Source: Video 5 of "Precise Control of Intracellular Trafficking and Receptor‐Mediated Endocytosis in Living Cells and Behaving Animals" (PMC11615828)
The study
The authors build a system meant to tether chosen vesicles to the cytoskeleton on demand. One dimerizing domain (FKBP) is fused to a vesicle marker and its partner (FRB) to a microtubule-binding protein (EMTB); the drug rapamycin brings FKBP and FRB together. They track vesicle movement in living cells.

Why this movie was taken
It tests conditions in which one part of the system is missing, either the drug or the FKBP tag. COS7 cells express EMTB-CFP-FRB (blue, microtubules) and a vesicle marker (green): LAMP1-mNeon-FKBP (lysosomes, top row), TGN38-mNeon-FKBP (post-Golgi vesicles, middle) or TGN38-mNeon without FKBP (bottom). Cells received 0.1% DMSO (solvent) or 100 nM rapamycin; by the design, the FKBP rows should be DMSO and the bottom row rapamycin, but the first and last frames do not label this. Columns: whole cell with boxed region, enlarged green image of the box, and tracked vesicle trajectories in the box, apparently coloured by mean speed (no colour key shown). One frame every 2.5 s, clock 0 to 162.5 s. Scale bar 10 µm (left column).

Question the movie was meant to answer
How do the labelled vesicles move over time in each row, and does their movement change after treatment?

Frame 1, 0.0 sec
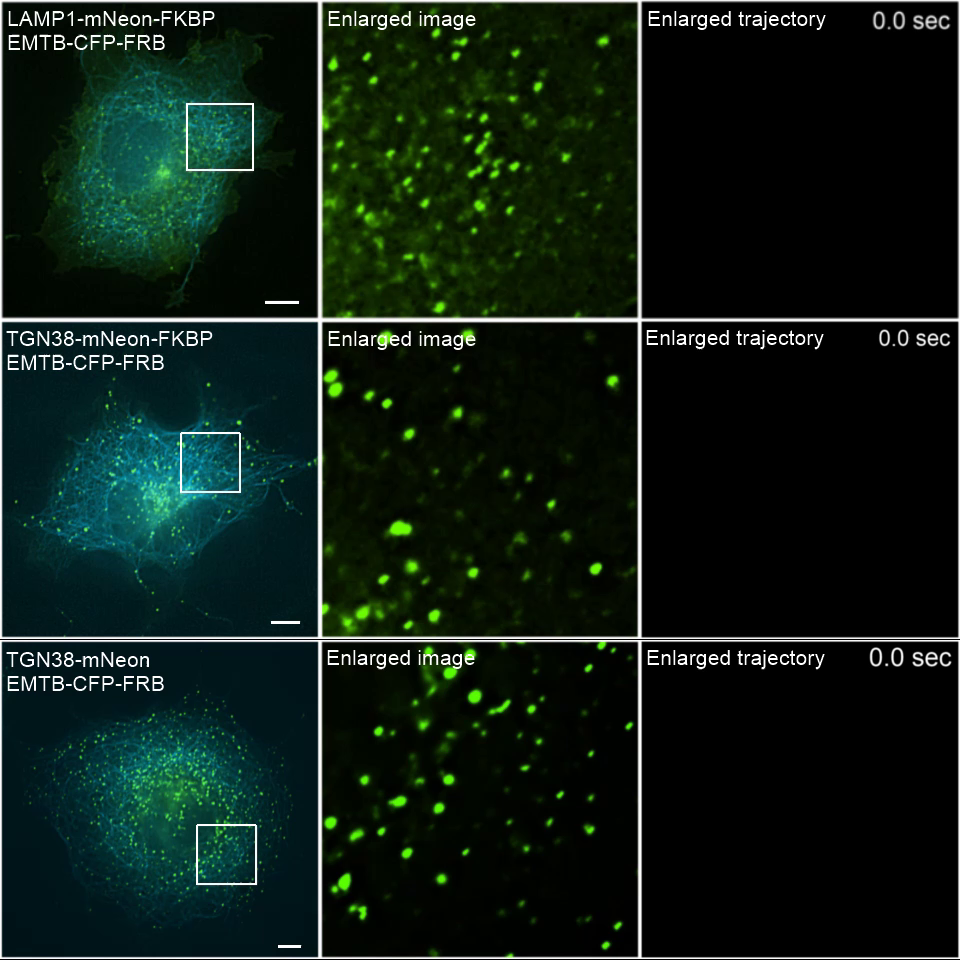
These COS7 cells move membrane cargo along microtubules, which EMTB-CFP-FRB marks as a filamentous lattice running from around the nucleus toward the cell edge. In animal cells generally, kinesins carry vesicles mostly outward and dynein carries them inward, with runs broken by pauses, reversals and confined jiggling. LAMP1 marks lysosomes and late endosomes. TGN38 cycles between the trans-Golgi network and the plasma membrane, so its puncta probably include returning endosomes as well as post-Golgi carriers.

Rapamycin should tether a vesicle only if FKBP is on its surface and FRB is on the microtubule. Each row is designed to lack one half of that link: the drug in the FKBP rows, the vesicle tag in the bottom row. If tethering needs both, transport should continue in all three.

At time zero, LAMP1 organelles are scattered through the cytoplasm and gather beside the nucleus. The TGN38-FKBP cell has a juxtanuclear cluster, probably Golgi, plus puncta reaching into thin processes, while untagged TGN38 fills its cell with many puncta. Most are discrete and rounded, though a few untagged TGN38 structures are elongated, perhaps tubular carriers or neighbours merged by blur. The vesicles do not visibly line up along microtubules. A single frame cannot show motility, and no tracks exist yet.

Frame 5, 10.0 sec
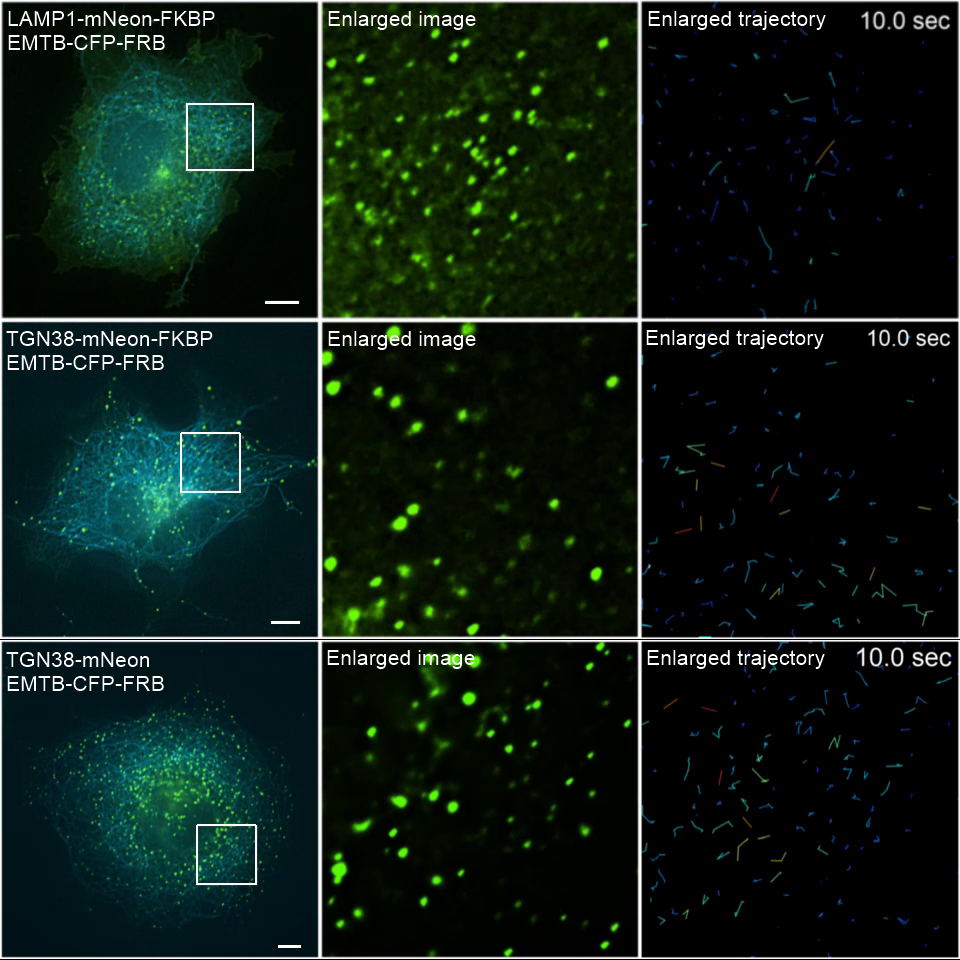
Vesicles in all three cells are moving. Most LAMP1 organelles only jiggle, leaving short, low-speed tracks, while a few make runs of a micron or more. That mix is typical of lysosomes, whose tracks in other cells show directed motor runs interspersed with diffusive motion (PMC3908945). Both TGN38 cells leave more of the longer, bent or zigzag tracks, suggesting livelier cargo with changes of direction. The straightest, fastest segments are consistent with kinesin or dynein runs, but at 2.5 s sampling some may be neighbouring vesicles linked by mistake.

In the TGN38-FKBP cell, a large bright body resolves into two puncta, either touching vesicles drifting apart or one dividing. An elongated untagged structure breaks into smaller spots, fitting either adjacent vesicles or a fragmenting tubule.

Nothing yet marks the addition of drug or solvent, so this movement may be the untreated baseline. It shows that expressing the tagged proteins leaves cargo mobile, but it cannot yet say whether rapamycin alone affects transport.

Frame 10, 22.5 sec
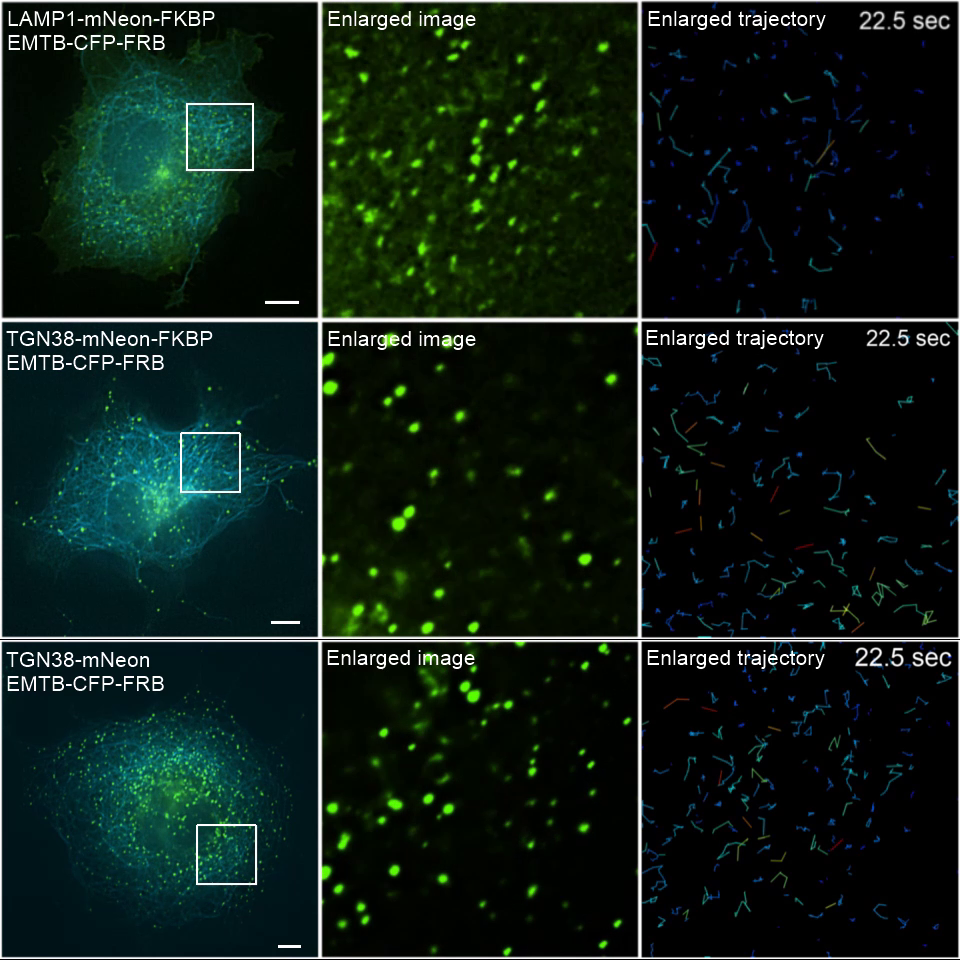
Transport continues in all three cells, with short displacements separated by pauses. In the TGN38-FKBP cell, one large vesicle shifts by nearly a micron within a few seconds and then almost stops, as if a motor run gave way to a pause or confinement. The two puncta that emerged from one bright body stay side by side, so parting neighbours and a completed division both remain possible. Among untagged vesicles, a large body comes to rest against a neighbour, but they remain distinct, so this is contact without visible fusion.

Most LAMP1 organelles still jiggle, while a few trace winding paths of several microns. Slower tracks lengthen and fold back, consistent with opposing motors, switching tracks or confined diffusion. Many of the fastest straight segments do not extend, so they were brief runs, vesicles leaving focus, or linking errors.

Tracks pile up on the display, so their growing density does not mean acceleration. No row visibly arrests.

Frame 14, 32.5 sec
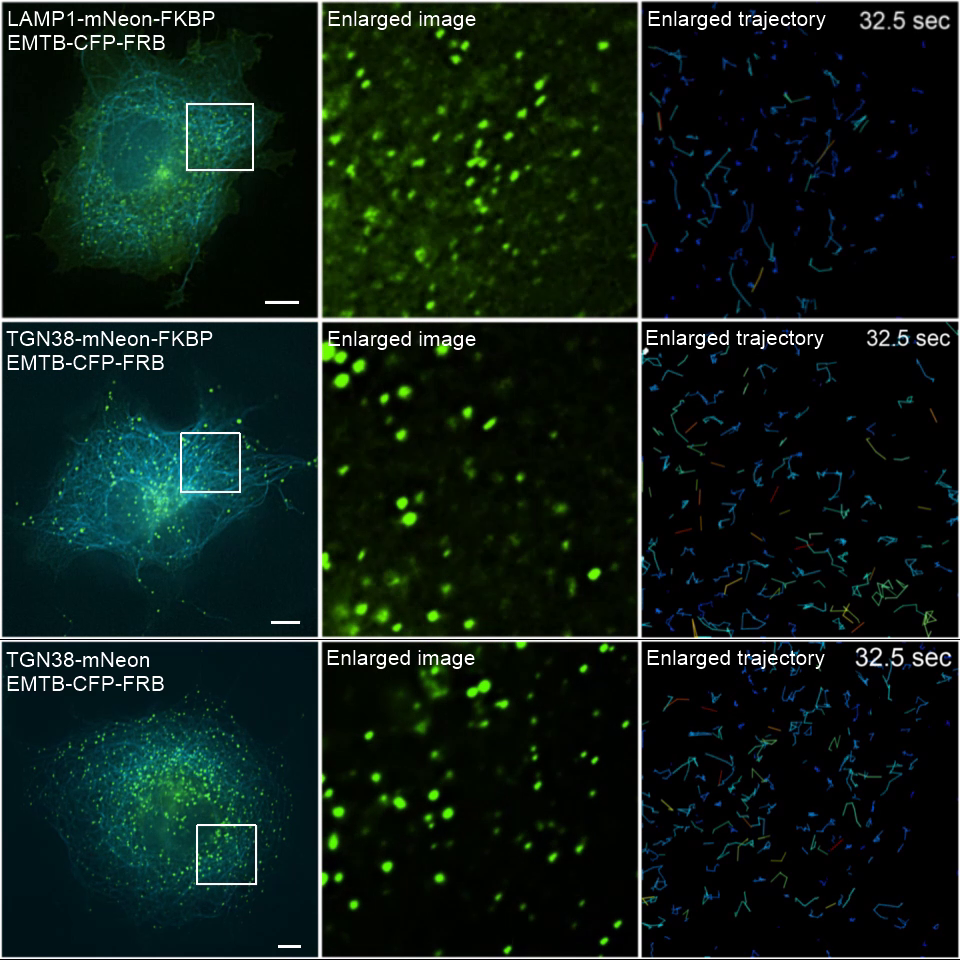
Transport continues in all three incomplete systems, and several vesicles now move relative to close neighbours. In the TGN38-FKBP cell, the paired vesicles open a clear gap at 27.5 s, draw closer again, then change orientation by 32.5 s, so they are two separate bodies that stay associated. The untagged pair also swivels by roughly a right angle while staying in contact. Such tumbling fits organelles loosely held together, or pulled by motors on crossing microtubules, but they may simply be crowded. Neither pair fuses.

Also in the TGN38-FKBP cell, large vesicles gather at one corner of the tracked region, while one near the opposite edge dims and blurs over about 5 s before vanishing. It probably left focus, although fusion with the plasma membrane cannot be excluded.

Most LAMP1 organelles remain confined, yet a few add new fast or curved runs. Occasional lysosomal runs therefore persist without the complete link.

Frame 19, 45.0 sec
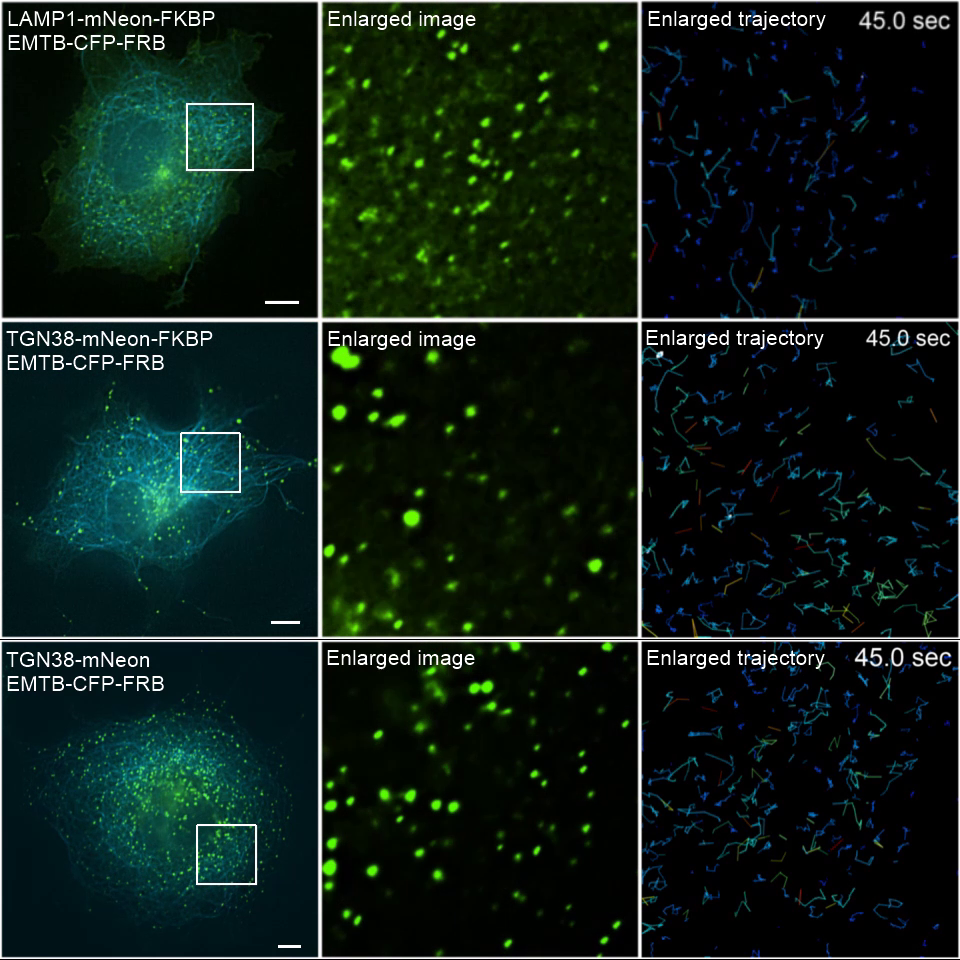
Transport continues without either complete tether, and in the TGN38-FKBP cell it now brings large vesicles close enough that fusion is possible. The tumbling pair draws together, lies end to end at 37.5 s, compacts by 40 s, shows two lobes again at 42.5 s, and is a single round body larger than either partner at 45 s. Endosomes are known to fuse with one another through tethering factors and SNAREs, but this pair could equally be stacked one above the other. If the body stays round, fusion becomes more likely; if it splits, overlap does. Two large vesicles at the corner of the tracked region also come into contact, but still look lobed.

The untagged pair keeps swivelling until its members sit side by side, yet both remain distinct, so prolonged contact alone does not make them merge.

LAMP1 organelles mostly shift by less than a micron and add few long tracks, so their largely confined behaviour persists. No row shows an abrupt arrest.

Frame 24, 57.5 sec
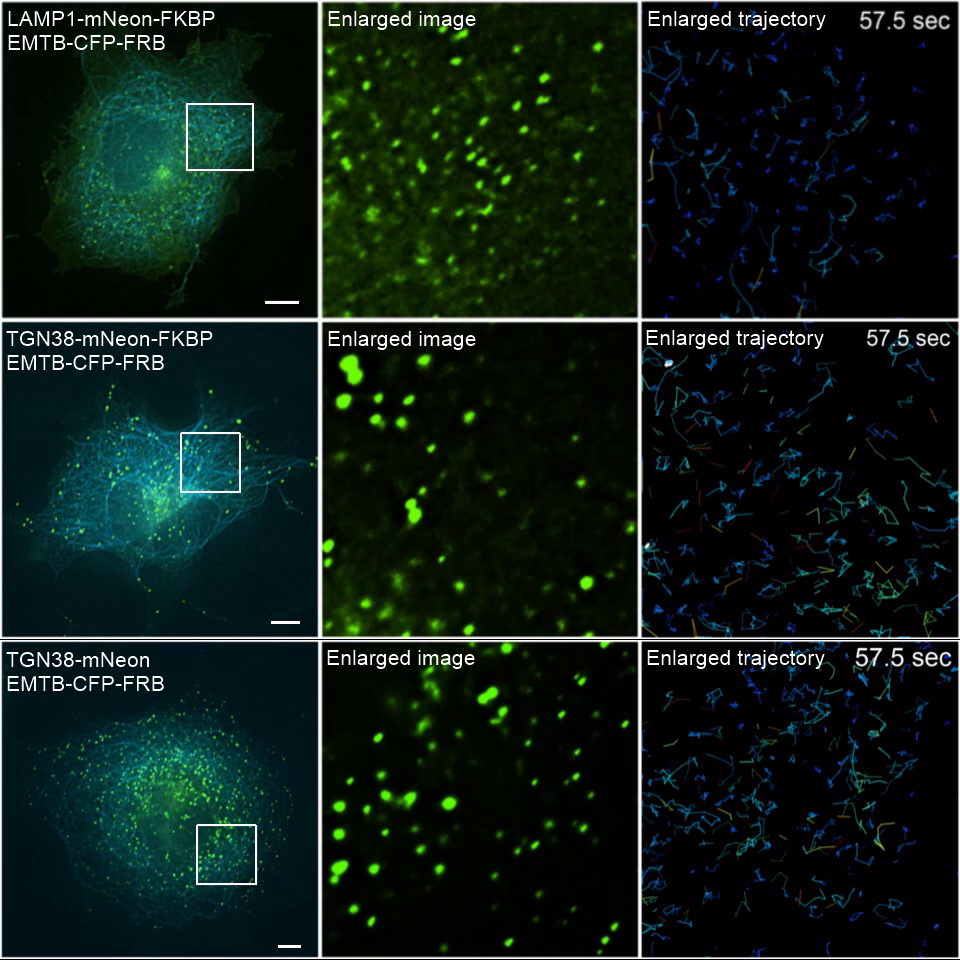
The pair in the TGN38-FKBP cell that looked like one round body reopens into two lobes by 47.5 s and stays two-lobed through 57.5 s, so the earlier merger was most likely overlap rather than fusion. The large vesicles in the corner do something similar: they compact, elongate, then show two lobes along a new axis, as expected of organelles that swivel against each other while staying separate.

In the untagged cell, two neighbouring vesicles close their gap by about 52.5 s, look like one elongated body at 55 s and a single larger round body at 57.5 s. Fusion is possible, but the reopened pair shows that one round frame is weak evidence. The long-lived untagged pair rotates again and still keeps two members.

Most LAMP1 organelles keep jiggling, but new tracks include a looping path and a short fast segment at one side of the tracked region. Lysosomes therefore remain able to travel, and no row shows the arrest expected from a complete tether.

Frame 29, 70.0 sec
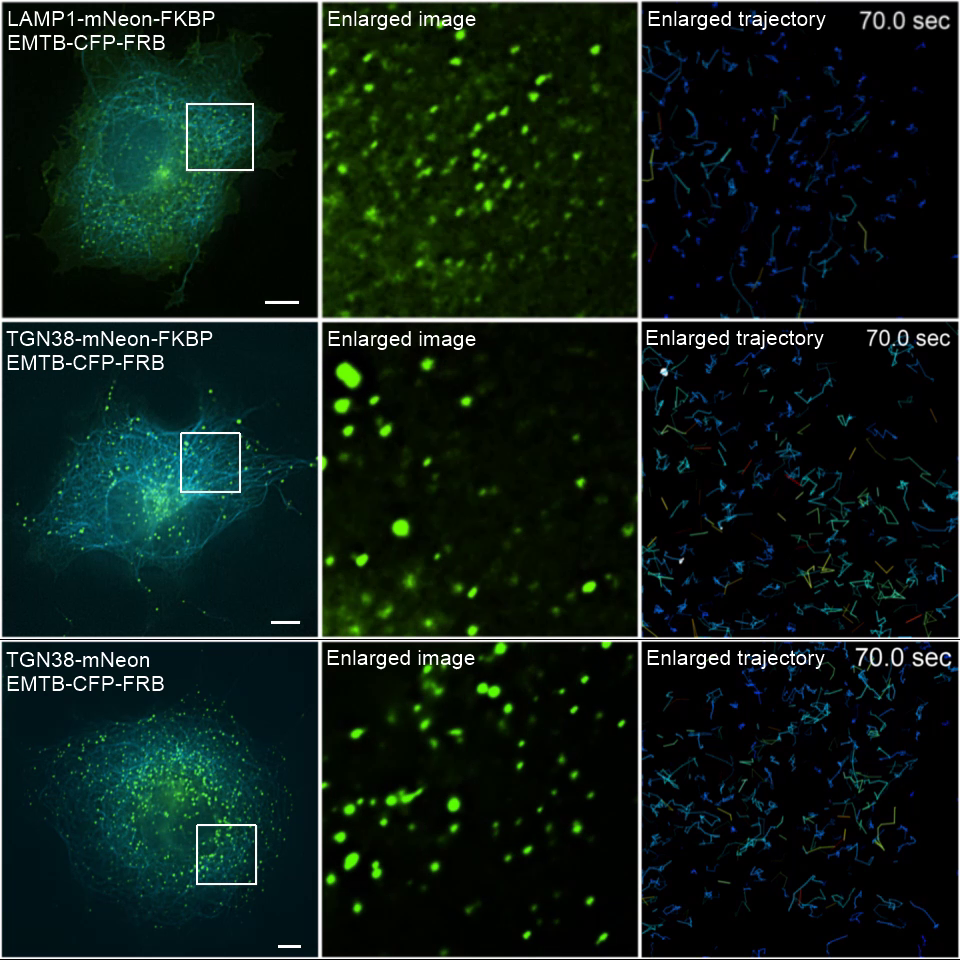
Motor-driven transport clearly persists in the TGN38-FKBP cell: one vesicle probably leaves a group of four near the corner cluster, draws alongside another vesicle at 60 s, then separates and crosses much of the tracked region by 70 s. Its steps of about 2 to 5 µm per 2.5 s imply roughly 1 to 2 µm/s, within the known range for kinesin or dynein cargo, although sparse sampling could confuse identities. Its bent path would fit a switch between microtubules. An FKBP tag without the completed link therefore does not prevent long runs.

The tumbling pair there stays two-lobed to 67.5 s, then looks like one round body again at 70 s. Having reopened once, it may simply be overlapping again. The corner pair also keeps swivelling.

The long-lived untagged pair turns and shows a narrow gap by 67.5 s, confirming two separate organelles. The other untagged pair, which looked like one round body at 57.5 s, stays single and round in every frame to 70 s, so fusion there becomes more likely than a passing overlap. LAMP1 organelles still mostly jiggle, with no sign of arrest.

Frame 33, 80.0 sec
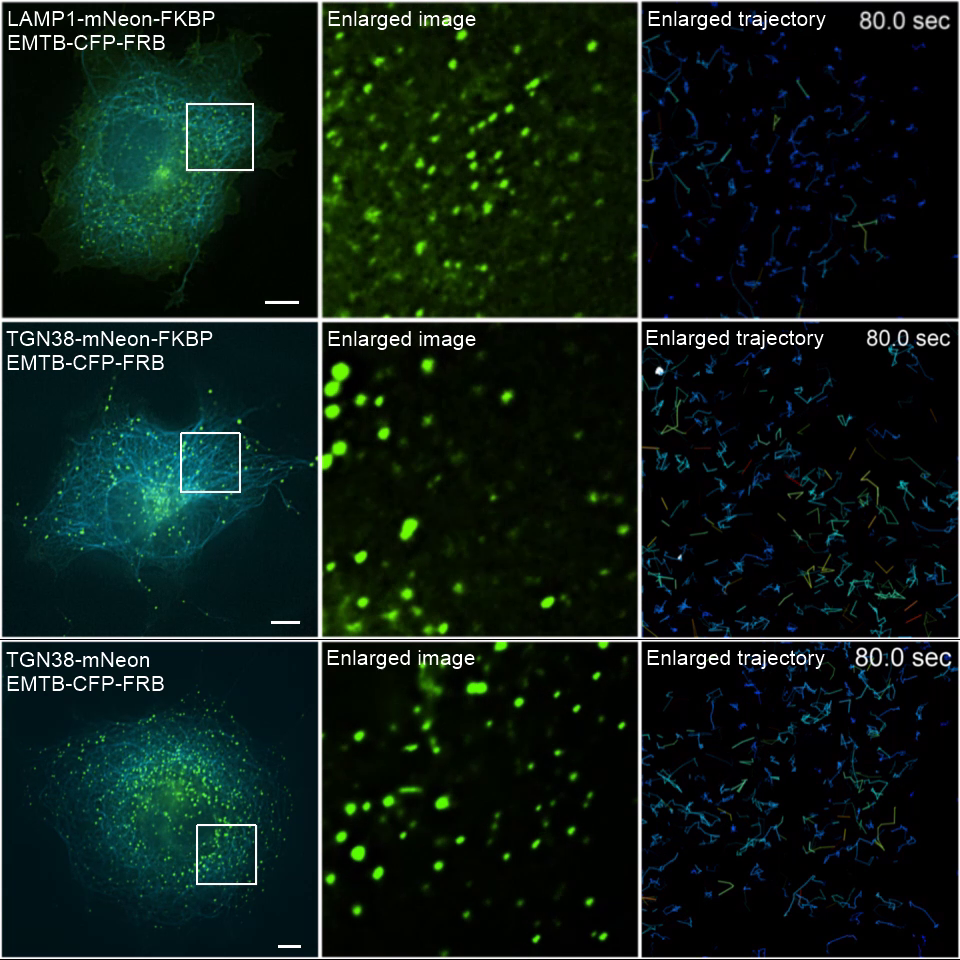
Transport without a complete tether continues in short bursts. In the TGN38-FKBP cell, one large vesicle drifts slowly until 75 s, covers about 3 µm by 77.5 s, then slows. That is roughly 1.2 µm/s, as expected if motors engage and then stall or let go. Many neighbours barely move in the same interval, so the bursts belong to individual vesicles, not to flow of the whole cytoplasm.

The tumbling pair stays round to 72.5 s, elongates again from 75 s and is clearly two-lobed by 80 s, which again favours overlap over fusion. The corner pair comes apart into two bodies by 80 s, so contact there was reversible too. In the untagged cell, the long-lived pair closes its gap again, while the body formed from the other pair moves about 1 µm as a single unit between 77.5 and 80 s, as fused membranes would. Close by, a thin rod pulls clear of neighbouring puncta, perhaps a tubular carrier detaching.

Most LAMP1 organelles still jiggle; several form a loose row, perhaps along a shared microtubule. Older tracks fade from the display, so track density cannot be read as a running total.

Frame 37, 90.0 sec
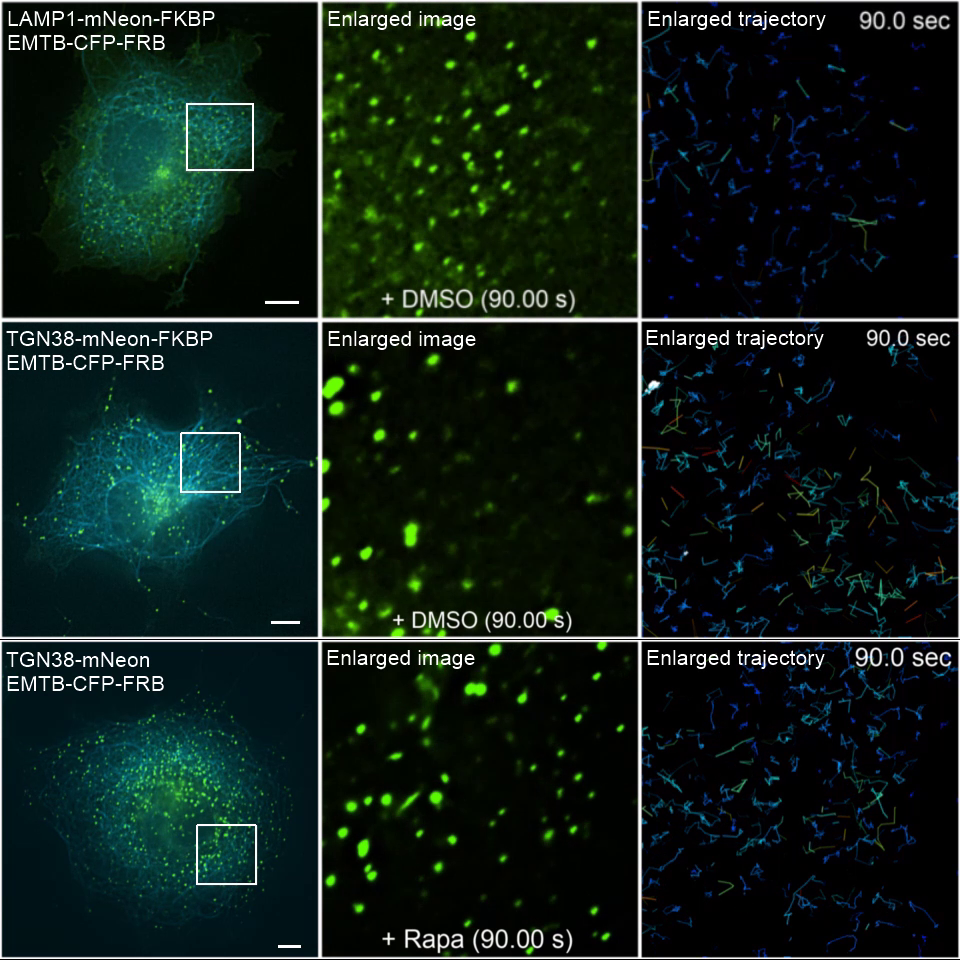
The treatments begin only now: DMSO enters the two FKBP rows and rapamycin the untagged row at 90 s. The motion so far is therefore baseline, and the drug's own effect can be tested only from here. Rapamycin crosses membranes, and in another FKBP-FRB system it rerouted tagged proteins to mitochondria within seconds (PMC2845799), but a frame at the moment of addition cannot show a response.

Just before addition, all three cells were still active. In the TGN38-FKBP cell, the tumbling pair swivels upright but keeps two lobes, and a large corner vesicle meets a neighbour by 90 s, again contact without demonstrated fusion. In the untagged cell, the rod tilts by roughly 45° while staying elongated at nearly 2 µm, fitting a tubular carrier, perhaps held at one end.

The loose LAMP1 row breaks up as its members shift individually, weakening the shared-microtubule idea. A fast new track segment confirms occasional lysosomal runs before DMSO.

